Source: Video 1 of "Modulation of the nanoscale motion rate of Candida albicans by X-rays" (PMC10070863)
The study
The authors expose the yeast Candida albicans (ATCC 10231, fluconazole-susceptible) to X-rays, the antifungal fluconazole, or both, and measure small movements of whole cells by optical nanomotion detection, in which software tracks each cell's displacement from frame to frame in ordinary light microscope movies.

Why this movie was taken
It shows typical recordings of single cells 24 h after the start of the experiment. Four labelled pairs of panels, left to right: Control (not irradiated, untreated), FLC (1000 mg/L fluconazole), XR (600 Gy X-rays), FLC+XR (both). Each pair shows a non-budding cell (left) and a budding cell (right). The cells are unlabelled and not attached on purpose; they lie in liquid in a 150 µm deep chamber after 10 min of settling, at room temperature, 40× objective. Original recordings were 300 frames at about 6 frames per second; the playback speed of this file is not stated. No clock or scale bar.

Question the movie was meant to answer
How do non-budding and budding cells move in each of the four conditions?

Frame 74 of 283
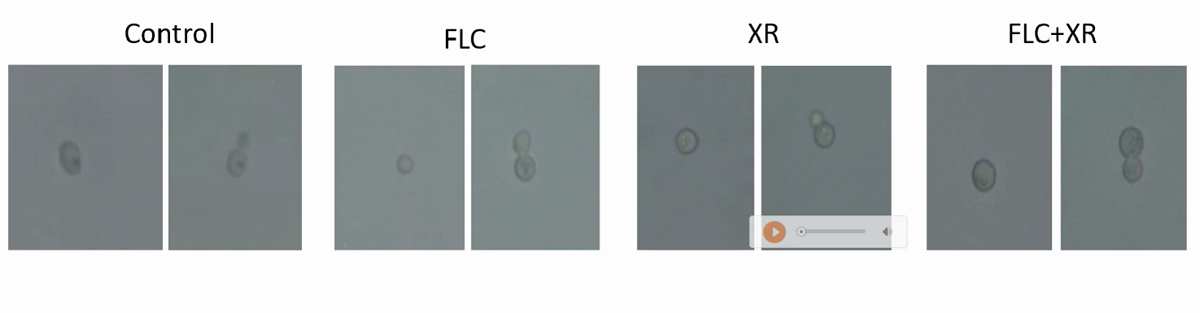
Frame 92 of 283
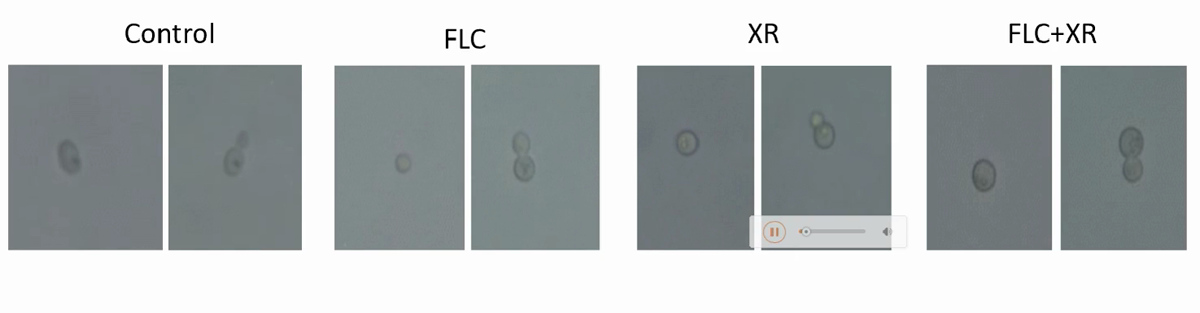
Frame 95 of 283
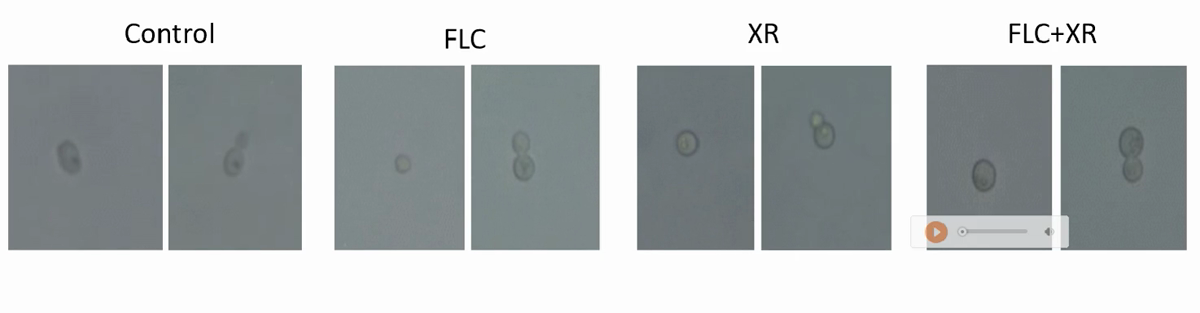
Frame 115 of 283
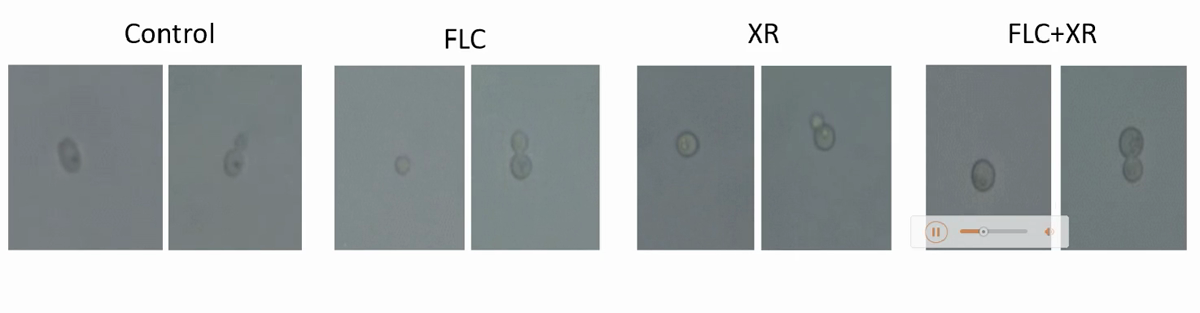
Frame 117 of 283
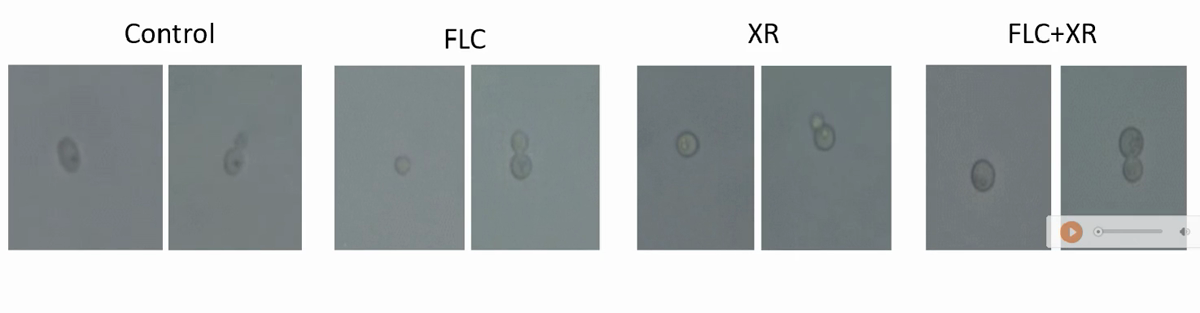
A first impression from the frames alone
Both irradiated cells creep the same way with almost no jitter or rotation. Seen: both cells shift by about a third of a cell width in nearly the same direction. The mother-bud axis hardly turns and there is little sideways wander, unlike the rocking controls. Established: metabolic loss alone cannot remove thermal motion, so a free dead cell should still jitter and turn. Inference: these cells are probably held on the floor while the view drifts. Radiation might have raised wall stickiness, for example through damage or exposed wall polymers, so low nanomotion could report adhesion as much as metabolism. Slow flow is less likely because it would leave the jitter in place.

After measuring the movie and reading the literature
Irradiated yeast look stuck while the view drifts
The two X-rayed yeast cells in this movie slide together by about 0.4 of a cell width, share a brief jolt and barely turn or wander, as expected if both were stuck in one drifting recording; whether X-rays made them stick cannot be told from two cells.

What cannot be tested comes first: there are no floor marks that could be tracked, killed cells, beads or flow, so adhesion and its cause remain inference.

A yeast cell lying free on glass is never still, alive or dead, because thermal collisions move and turn it. Both XR cells (2 of 2) break that expectation. The non-budding cell moved 8.5 px and the budding cell 9.8 px downwards, about 0.4 of a cell width. Sideways they wandered 0.1-0.2 px over 20 frames, against 1.6-1.9 px in the two controls; their angles ranged over 6 and 5 degrees, against 47 and 36. A rough thermal estimate for a free cell gives about a micrometre of wander and tens of degrees. The observation is confirmed.

The movie is a screen recording of a slide whose clips were started in turn, the second XR clip about 20-21 frames after the first. Cells from one recording should match at that delay, and these do: detrended r is 0.84 at 21 frames, their relative motion is 0.39 px where independent cells would give 1.49, and each makes one two-frame jolt, at frames 173 and 194 (kymographs). The other three pairs show nothing comparable.

Some measurements go against a perfectly rigid common drift. Similar jumps occur in four of the six other cells, the XR cells separate by up to 2.2 px, small steps outside the jolt do not match, and later excursions differ. I therefore put cells held to the surface in one drifting, jolted view at about 80%. Flow would leave jitter; lost metabolism would leave thermal motion; size is too weak.

Radiation as the cause is not shown. The two cells are barely independent. Of the two cells given both treatments, the budding one is as still, but the non-budding one moved 13 px. Sticky glass or choice of example would do.

The paper reports lower XR nanomotion at 24 h and reads it as metabolic. I found no mention of chamber adhesion, drift correction or thermal controls. Its Fig 4C tracks lack this creep, so whether drift enters its numbers is unknown. A method paper coats chambers against adhesion, adhering bacteria show confined Brownian motion, and irradiated C. tropicalis adheres more. This is a known kind of confound in a new case; a non-stick chamber, killed cells and beads would settle it.

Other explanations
1. Slow flow carrying free cells: about 5%. For: common direction. Against: jitter and rotation should remain and are missing.
2. Metabolic motion lost but cells free (the paper's reading) as the sole cause: about 10%. For: the paper's population fall at 24 h. Against: wander and rotation lie far below a thermal estimate that rests on assumed scale and viscosity.
3. Codec or display artefact: about 5%. Compression could hide sub-0.1 px jitter. Against: jitter is resolved in controls of similar clip length, and a codec glitch would hit both panels at the same output frame.
4. Larger cell size: minor contributor. The paper plots XR G0 cells about 1.2 times larger (Fig 4D); diffusion scales as 1/radius, too weak for a 10-fold drop.
Within the holding explanation, a cause other than radiation (sticky glass, longer contact, choice of example) is at least as likely as radiation: two cells, probably one field, and the FLC+XR non-budding cell, also irradiated, moved 13 px with 0.8 px transverse wander, so irradiation does not always give arrest.

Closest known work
Nearest: PMC10070863 (opened, source): same cells, lower XR nanomotion at 24 h. Left as new: in this movie the 2 XR cells move together and look surface-held, so adhesion is an unexamined confound.
PMC10956355 (passages opened): optical nanomotion paper that coats chambers so cells do not adhere. Same concern; no irradiated cells.
PMC5491521 (passages opened): bacteria adhering to glass show confined Brownian vibration that shrinks with adhesion force. Same physics; bacteria, no radiation.
PMC5738833 (passages opened): gamma-irradiated Candida tropicalis adheres more to plastic, silicone and cells. Makes the cause plausible; other species, 72 Gy cumulative, static assay.
PMC11350713 (passages opened): C. albicans nanomotion in microwells; no adhesion confound in those passages.

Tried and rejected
Centroid tracking failed when the player bar crossed a cell; replaced by rigid registration inside clip windows. Background correlation peaked near zero shift in every panel tested; fixed pattern and compression, so uninformative on drift. Small-step matching outside the jolt failed (r = 0.07). Two-frame jumps alone are not specific: 1 control non-budding, 3 control budding, 1 FLC non-budding, 1 FLC+XR non-budding. The other three pairs gave no comparable common motion. Searches listed no paper joining irradiation, adhesion and optical nanomotion; only titles and openings were seen for most hits. Supplementary figure panels could not be opened.

